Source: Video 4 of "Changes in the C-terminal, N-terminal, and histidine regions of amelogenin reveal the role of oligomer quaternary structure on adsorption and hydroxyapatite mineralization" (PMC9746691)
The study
The authors delete charged or histidine residues from recombinant amelogenin (wild type: rpM179) and compare how the variants behave on single crystals of hydroxyapatite (HAP), the enamel mineral, and during mineralization in vitro. No cells are filmed.

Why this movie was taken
It belongs to a set with one movie per protein at the same low concentration. Here the protein is H3, which lacks three central histidines (H67, H68, H69), at 15.6 µg/ml in 25 mM Tris-HCl, pH 8.0, at ambient temperature. In situ atomic force microscopy, in liquid, images the (100) face of a HAP crystal. Single panel, no fluorescent marker; the false colour is presumably surface height, brighter being higher (no colour scale is given). Time zero is injection of the protein solution into the liquid cell. The printed clock runs from 2.13 to 125.55 min over 47 frames, on average about 2.7 min apart. Scale bar 200 nm.

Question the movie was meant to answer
Does this variant adsorb onto the HAP face, and if so, how do the amount, size and arrangement of adsorbed material vary with time?

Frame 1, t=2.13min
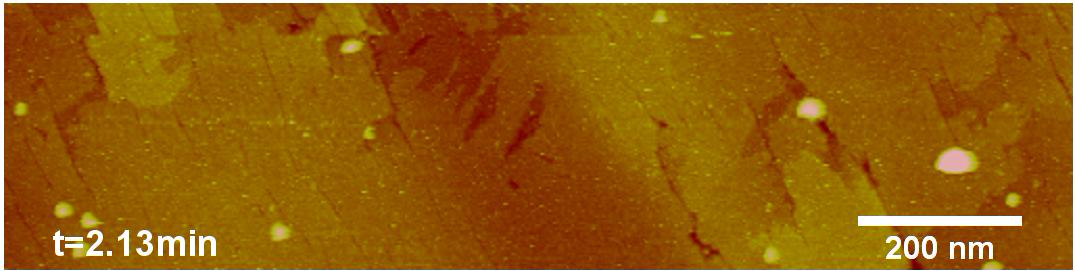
Amelogenin, the main protein of forming enamel, is meeting a bare mineral face here, and the question is whether H3 can still bind it. In enamel, amelogenin assembles into oligomers and larger nanospheres and helps guide the growth of long apatite crystals; the (100) plane is one of their side faces. Earlier work assigns much of the mineral binding to the charged C-terminus, which H3 should retain. At pH 8 histidines are mostly uncharged, so losing three central ones probably alters folding or protein–protein contacts more than net charge.

Two minutes after injection, the HAP face is still largely exposed: its flat terraces, ragged steps and roughly parallel narrow grooves remain sharply resolved, so no continuous protein layer hides them. Numerous specks only a few nanometres wide dot the terraces, also visible in the close-up. They are probably the first adsorbed monomers or small oligomers, although scan noise could account for some. About a dozen taller particles, mostly 15–35 nm across and one near 50 nm, lie scattered, some beside grooves. They could be protein assemblies or particles already on the crystal; without a pre-injection frame I can't tell, and tip broadening inflates their widths.

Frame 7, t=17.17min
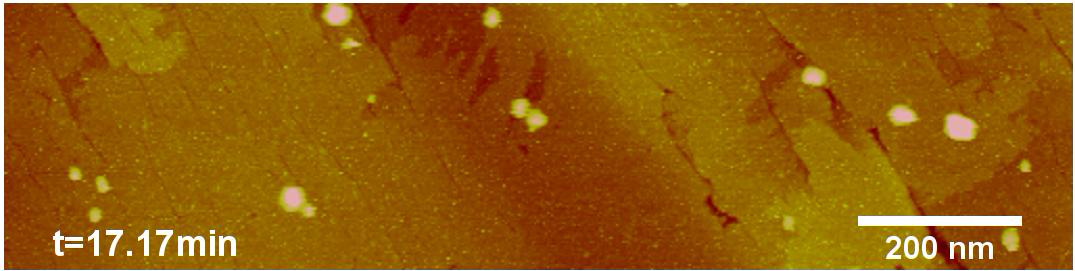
H3 is reaching the mineral as discrete particles rather than spreading into a film. By 5.12 min a new particle lands beside the largest one and another on the lower terrace, both first caught as partial, scan-streaked profiles. They then become compact and stay put relative to nearby steps, so they were probably loosely held or landing mid-scan before attaching firmly. From 7.25 min material gathers at the end of a groove and resolves into an adjoining pair. Smaller particles appear beside existing ones at 12.03 and 17.17 min, and two older particles broaden early, from roughly 25 to 35 nm.

These arrivals show that some particles come from solution. They are probably preformed oligomers or nanospheres, although assembly on the crystal is possible. Landing next to grooves and particles hints at favoured sites or protein–protein contact, but the numbers are too few to test this. The fine specks show no clear increase, and steps remain sharp: coverage is still sparse.

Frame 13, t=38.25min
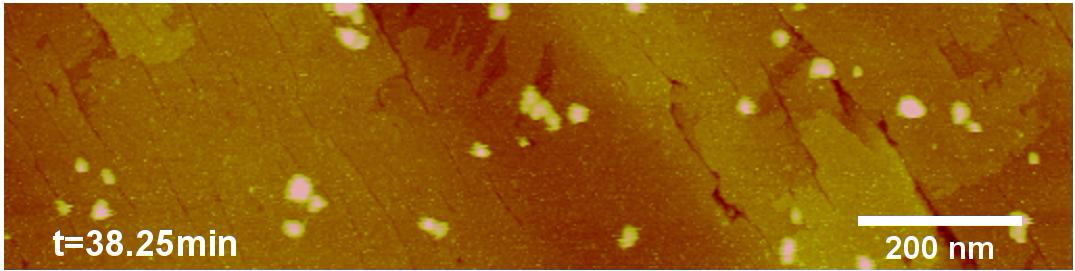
H3 now accumulates faster, and attachment proves reversible at two sites. Through 22.10 min few particles arrive, but after the 8-min gap between scans at least six appear between 30.35 and 32.83 min, roughly 15–25 nm across, and most persist. The count about doubles by 38.25 min. Many land on open terrace, weakening the hint that grooves are favoured. Others join existing assemblies: the central pair becomes a short cluster of three or four, suggesting protein–protein contact stabilises newcomers. Most of the burst follows the restart of scanning, so accumulation during the pause does not explain it well; slow oligomer assembly could.

The largest original particle is cut off mid-scan at 22.10 min, is only a sliver at 30.35 min, and is replaced by two smaller adjoining particles by 32.83 min. The tip probably dislodged it, leaving either fragments or a site for new arrivals. A small original particle beside a step, steady since the first scan, is also gone by 30.35 min and its site stays empty. Neither was therefore permanently fixed. Terraces between particles remain exposed.

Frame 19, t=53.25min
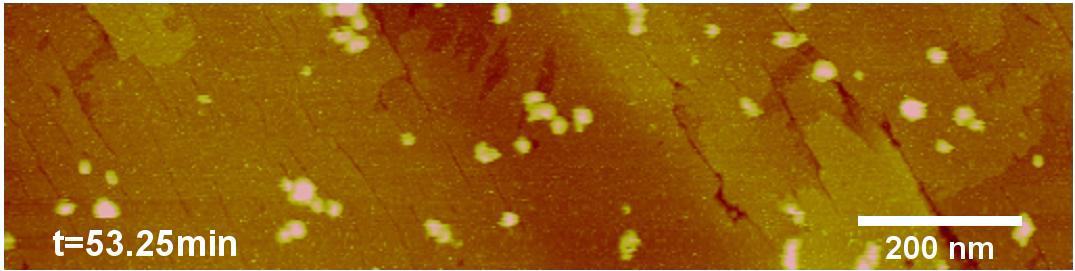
H3 keeps adding to the crystal as separate particles, mostly after about 46 min; until then few new ones hold. At least six join by 53.25 min, on open terrace and against existing groups. This happens during regular scanning, so attachment doesn't need a scan pause, though that could still have contributed to the earlier burst.

Several newcomers again firm up over successive scans. A sliver beside a small pit below the central cluster becomes a compact particle about 20 nm wide by 43.35 min and stays. Two on open terrace go from streaks to compact profiles, one between about 46 and 53 min, the other from 48.38 min. Loosely held assemblies are probably gaining contacts with the mineral, although protein addition could also enlarge them.

The lower-left group gains a particle, and central-cluster members shift slightly yet remain distinguishable, suggesting contact without fusion. Individual particles stay roughly 15–30 nm wide, and bare terrace still dominates: coverage rises mainly by number.

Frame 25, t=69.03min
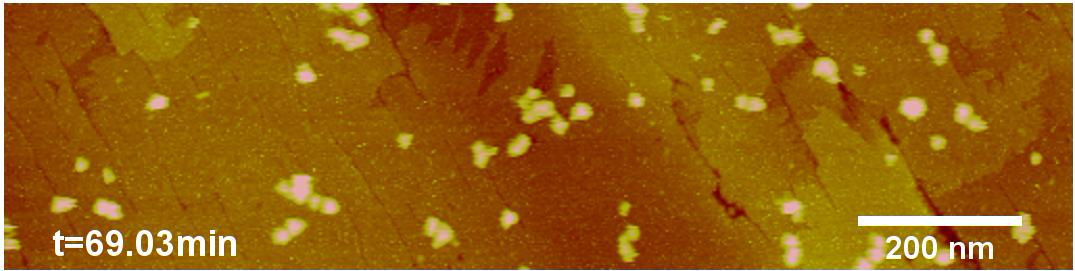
H3 is still accumulating, and attachment outpaces loss: ten or more particles join and hold, and none of the established ones clearly leaves. The fastest phase is 53–58.5 min. By 56.00 min, a newcomer has reached the left terraces as streaks that later become a compact particle, and a spot that was barely a speck at 53.25 min has become a particle about 20 nm wide. That specific site may have held a small oligomer that recruited more protein, or simply been where an assembly landed.

Other arrivals settle beside existing particles. A right-hand particle gains a partner by 56.00 min, the central cluster gains a lobe by 58.53 min and a close neighbour by 63.62 min. The particle beside the pit elongates from about 20 to 30 nm, probably by adding protein, though deformation is possible. Members remain distinguishable, again favouring contact over fusion.

Grooves fade and particles broaden around 58–66 min, then sharpen together, suggesting a temporarily blunter tip rather than a protein film. Bare mineral still predominates.

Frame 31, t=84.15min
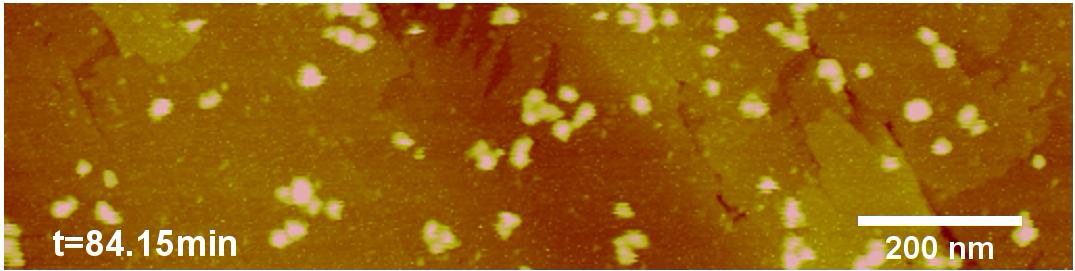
H3 continues to load the crystal one assembly at a time, and some particles now seem to start from smaller material already held on the mineral. Three low spots present at 69.03 min, one on the left terrace and two near the right-hand grooves, become particles about 15–25 nm wide by 84.15 min. The left one stays small and streaky for several scans before becoming compact. This strengthens the idea that a bound oligomer can recruit more protein, although loosely held assemblies becoming easier to image would look similar.

Fresh arrivals also continue: one joins the upper-right terrace, and another appears as streaks beside the bright terrace from about 76 min, probably still weakly held. Groups along the upper edge also gain members. Below the central cluster, a projecting lobe nearly disappears at 79.05 min and then returns, so some contacts remain mobile or are disturbed by the tip.

No established particle clearly leaves. Fine grooves fade again and many outlines broaden by 84.15 min, so a blunter tip could explain much of the apparent swelling; bare mineral still dominates.

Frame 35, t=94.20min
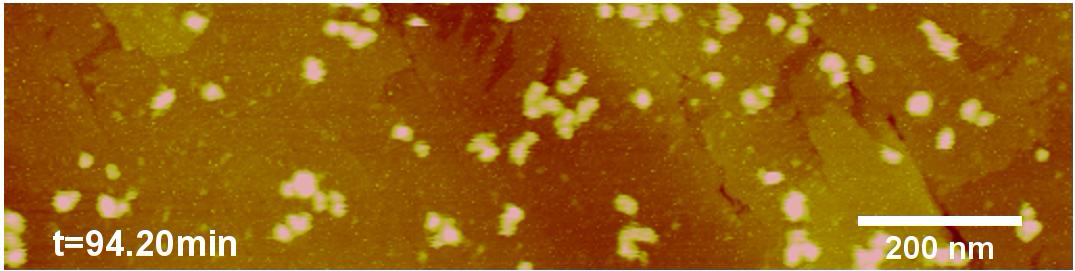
H3 is now growing mainly where protein already sits, so the deposit is becoming clustered rather than evenly spread. In the central group, the isolated upper-right particle gains a partner by 89.22 min, and the lower particle gains a lobe by 91.67 min; both additions persist. That lower particle also comes into contact with the trio beside it, linking formerly separate subgroups into a short, branched chain. Its members remain distinguishable, which favours protein–protein contact over fusion. A low spot beside a terrace particle left of the group is compact by 86.70 min and stays, another case consistent with a bound oligomer recruiting protein or firming its hold.

Some contacts remain weak: a small side lobe on the pair below the central group is gone after 86.70 min, perhaps moved by the tip. No established particle clearly leaves.

At 86.70 min fine grooves reappear and several outlines narrow, then the grooves fade again, supporting tip changes as the cause of much of the apparent swelling. Bare mineral still separates the clusters.

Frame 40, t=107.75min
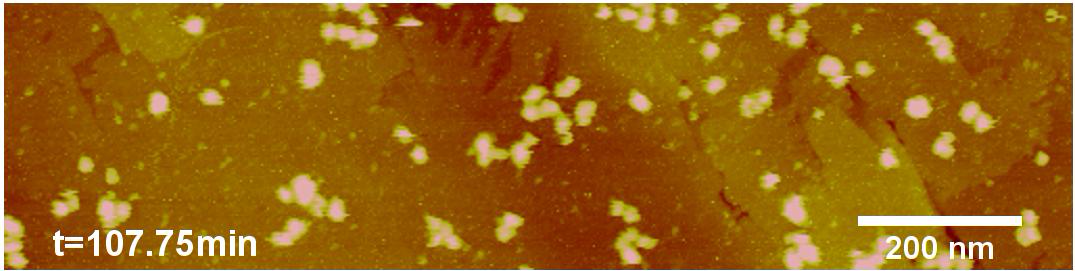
H3 accumulation has slowed sharply: particles cover about 9.5% of the analysed face at both ends of this interval, and the assemblies already on the crystal mainly rearrange. Just below the central group, the left-hand assembly changes outline from scan to scan and extends a thin arm toward its neighbour. The arm reaches across at 102.63 min, is withdrawn at 105.25 min and is back at 107.75 min. This is probably a loosely held oligomer that either protein can contact, though tip dragging could also displace it. To their left, one member of a pair shrinks to a streaky remnant while its smaller partner becomes larger and more compact. The central group's lower particle thins and becomes streaky, so its chain is only weakly linked.

A few small arrivals do hold: a low particle about 10 nm wide on the right-hand terrace from 97.65 min, one beside a left-terrace particle from about 100 min, and one at the bright terrace's upper tip from 102.63 min. A streaky object in the upper-right corner looks weakly held. Faint curved threads lie beside the raised left-hand patch at 102.63 and 107.75 min; they may be mobile protein strands or contaminant. Bare mineral remains plentiful, so lack of space is unlikely to explain the slowdown.

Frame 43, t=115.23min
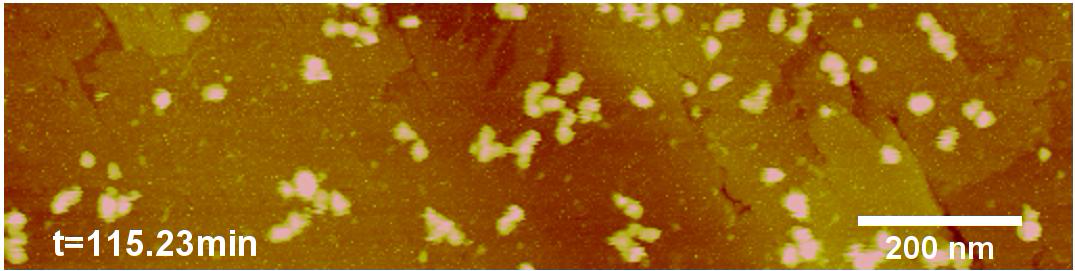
H3 accumulates slowly, mostly within material already on the crystal. Below the central group, the arm broadens into a lobe, then thins to a bridge as the neighbour elongates. The contact opens only slightly at 110.27 min, so it now lasts longer, although its protein still moves or deforms.

Several weak profiles firm up. The streaky remnant left of this pair is compact again by 115.23 min without its partner obviously shrinking, which favours loosening and re-anchoring over protein transfer. The central group's lower particle also becomes compact, while its right-hand member turns streaky. Two low spots beside right-hand grooves become more prominent, probably by recruiting protein or attaching more firmly. On the left terraces a small low particle appears beside a groove and persists from about 110 to 115 min, while the low particle on the right-hand terrace stays put, so new material can still hold on bare mineral.

The streaky corner object is gone from 110.27 min, so it never bound stably. A curved thread about 120 nm long crosses the left terrace at 110.27 min and is gone by the next scan. Threads lay elsewhere on this terrace in earlier scans, so this material is mobile; it could be a protein strand or contaminant.

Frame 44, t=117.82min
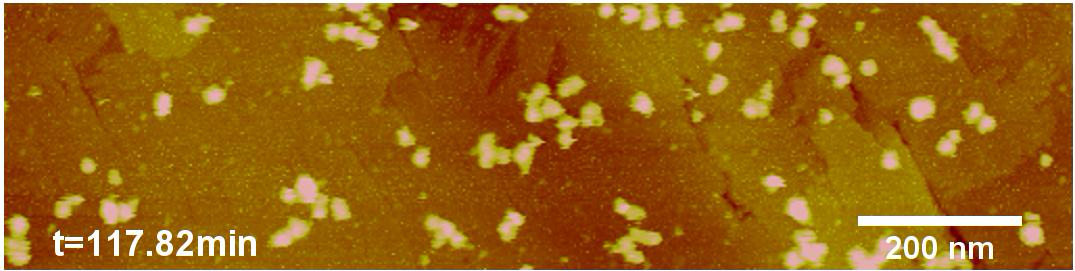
H3 continues to add slowly at occupied sites while weakly held protein keeps shifting within groups; no established assembly leaves. On the left terrace, an isolated particle that had been broadening shows a distinct side lobe, probably a newly joined or newly resolved assembly. The small particle beside the left-hand groove is streaky but still present.

Below the central group, the left assembly's thin bridge draws back into a compact lobe about 15 nm wide, leaving only a very narrow gap to its neighbour. That neighbour's upper end, solid at 115.23 min, becomes a pointed, streaky piece barely joined to the rest, and its lower end tapers. Its core stays put, so probably only the outer oligomers lack firm contact with mineral; tip drag could be pulling at them. The central group's right-hand member fills out again while the lower particle thins and grows a spike. Here repeated reversals favour loosening and re-anchoring over steady growth, and make the lower particle's firming at 115.23 min look temporary.

Fine grooves on the left terrace sharpen, so a sharper tip may explain some of the narrowing and the clearer separation of the pair left of this group.

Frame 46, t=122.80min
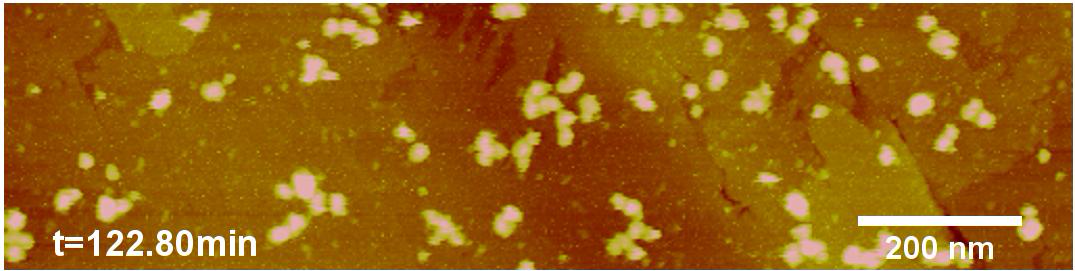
H3 keeps adding slowly: material already held on the mineral becomes better established and occupied sites grow. Beside the groove right of the central group, a streaky remnant firms into a compact particle nearly 20 nm wide by 122.80 min. On the left terrace, a small spot present since about 100 min beside one particle becomes more prominent from 120.30 min, and the isolated particle that gained a side lobe keeps it, as a short cluster. A small new particle also appears above that cluster at 122.80 min. Recruitment of protein or firmer attachment would explain the enlarged spots; isolated firm particles nearby barely change, so a blunter tip alone does not.

Protein–protein contacts keep shifting. At the lower edge, right of the central group, a pair extends until it touches the assembly below, linking two subgroups. The upper-right elongated assembly instead narrows at its middle, almost separating into two particles. The central group's lower particle is compact again, so its weak profile was a passing state.

Attachment is still uneven: a particle left of the bright terrace flattens into a streaky sliver, as if loosening under the tip. No established particle is clearly lost, and bare mineral remains.

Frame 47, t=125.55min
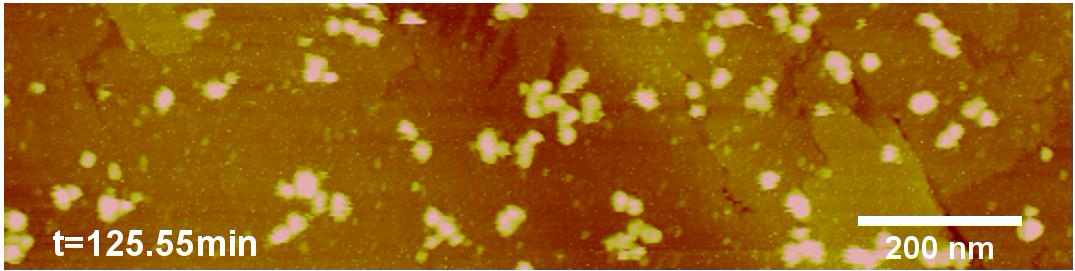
H3 ends the movie still accumulating, slowly: the particle-covered area is about 11.5% of the analysed face, up from about 9.5% at 107.75 min. A blunter tip explains part of that rise, but growth is uneven, and several groups gain a fifth or more in area while firm isolated particles hardly change. The small particles beside the left-hand groove, on the right-hand terrace and above the left cluster persist, and no established one is lost. Weakly held parts keep loosening and re-anchoring. The sliver left of the bright terrace is compact again; a particle at that terrace's upper tip and another near the top edge now turn streaky instead. Below the central group, the left assembly's pointed lobe draws back and its neighbour's upper end firms up, while both cores stay put. The upper-right assembly's narrowed middle fills in, and the lower-edge link reported at 122.80 min reopens, so that contact was not stable.

Over two hours, then, this variant does adsorb, mainly as particles about 15–30 nm wide that increase in number, cluster and do not fuse into a film. Losing the three histidines therefore doesn't abolish binding. Depleted binding-ready protein could explain the late slowing, but this movie cannot establish that.

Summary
Amelogenin H3 binds the HAP face as discrete assemblies, probably oligomers or small nanospheres, that attach, gather neighbours and stay separate. At 2.13 min about a dozen particles and many few-nanometre specks lie on exposed terraces; some may predate the protein. Few arrivals hold until 22 min. The particle count then roughly doubles by 38 min, with another burst around 46–58 min, on open terrace and against existing assemblies. Several newcomers change from streaky to compact, as if gaining contacts with mineral. The largest original particle is cut off mid-scan at 22 min, probably dislodged by the tip, and two smaller ones occupy its place by 33 min; a small original particle is also lost. From about 69 to 94 min, low spots become particles and protein increasingly joins occupied sites, making short, branched clusters. After about 95 min new landings become rare, but accumulation only slows: a few small particles still hold and some groups keep growing. Until 125.55 min, outer members loosen and re-anchor around fixed cores, while bare mineral still separates the clusters.

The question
The movie answers it partly. H3 adsorbs: particles cover about 1% of the analysed face at 2.13 min, 4% at 53.25 min, 9.5% between 94 and 108 min and 11.5% at 125.55 min. These are upper estimates, because the tip broadens particles and becomes somewhat blunter. Most stay about 15–30 nm wide, so loading rises first by number and later by clustering. Their arrangement changes from scattered particles to pairs and clusters, never a visible film. Protein coating the terraces as a smooth, very thin layer would be hard to exclude. Missing are a pre-injection frame, a height scale, a second region and control scans, so absolute amount and scanning effects stay uncertain. In the paper's companion movies at the same concentration, wild type covers its face much faster with mostly smaller, evenly spread particles, roughly a third or more of the surface after an hour, and the SEKR and H2 variants also become dense. H3 therefore looks like the weak binder of these four, but each movie shows one region, with its own surface texture and colour scaling; this crystal is the only one of the four with obvious steps and grooves.

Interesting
First, H3 slows with much mineral bare, whereas wild type, SEKR and H2 fill their faces. Few binding-ready assemblies, scarce binding sites on this crystal, or tip removal of weak arrivals could explain this. I am confident of the slowdown and the sparse loading here, not of their cause. Inject fresh protein at 100 min, image an unscanned area, and compare H3 with wild type on the same crystal.

Second, low spots on the mineral become particles, at 69–84 min and again from about 100 min. Bound oligomers may recruit protein, or weakly held assemblies may simply anchor; my confidence is low to moderate. Replace the solution with protein-free buffer: recruitment should stop, whereas anchoring could continue.

Third, assemblies touch without visibly fusing, and links open and close while cores stay put (102–125 min). Protein–protein contacts may be weaker than core–mineral contacts. Other work reports that apatite can break amelogenin nanospheres down into monomers [PMC4109566]; here most established particles keep their size, so no such general breakdown is visible. I am confident of the shape changes, but less sure they are spontaneous, because the tip could pull outer members. Vary imaging force and scan direction, and measure detachment by force spectroscopy.

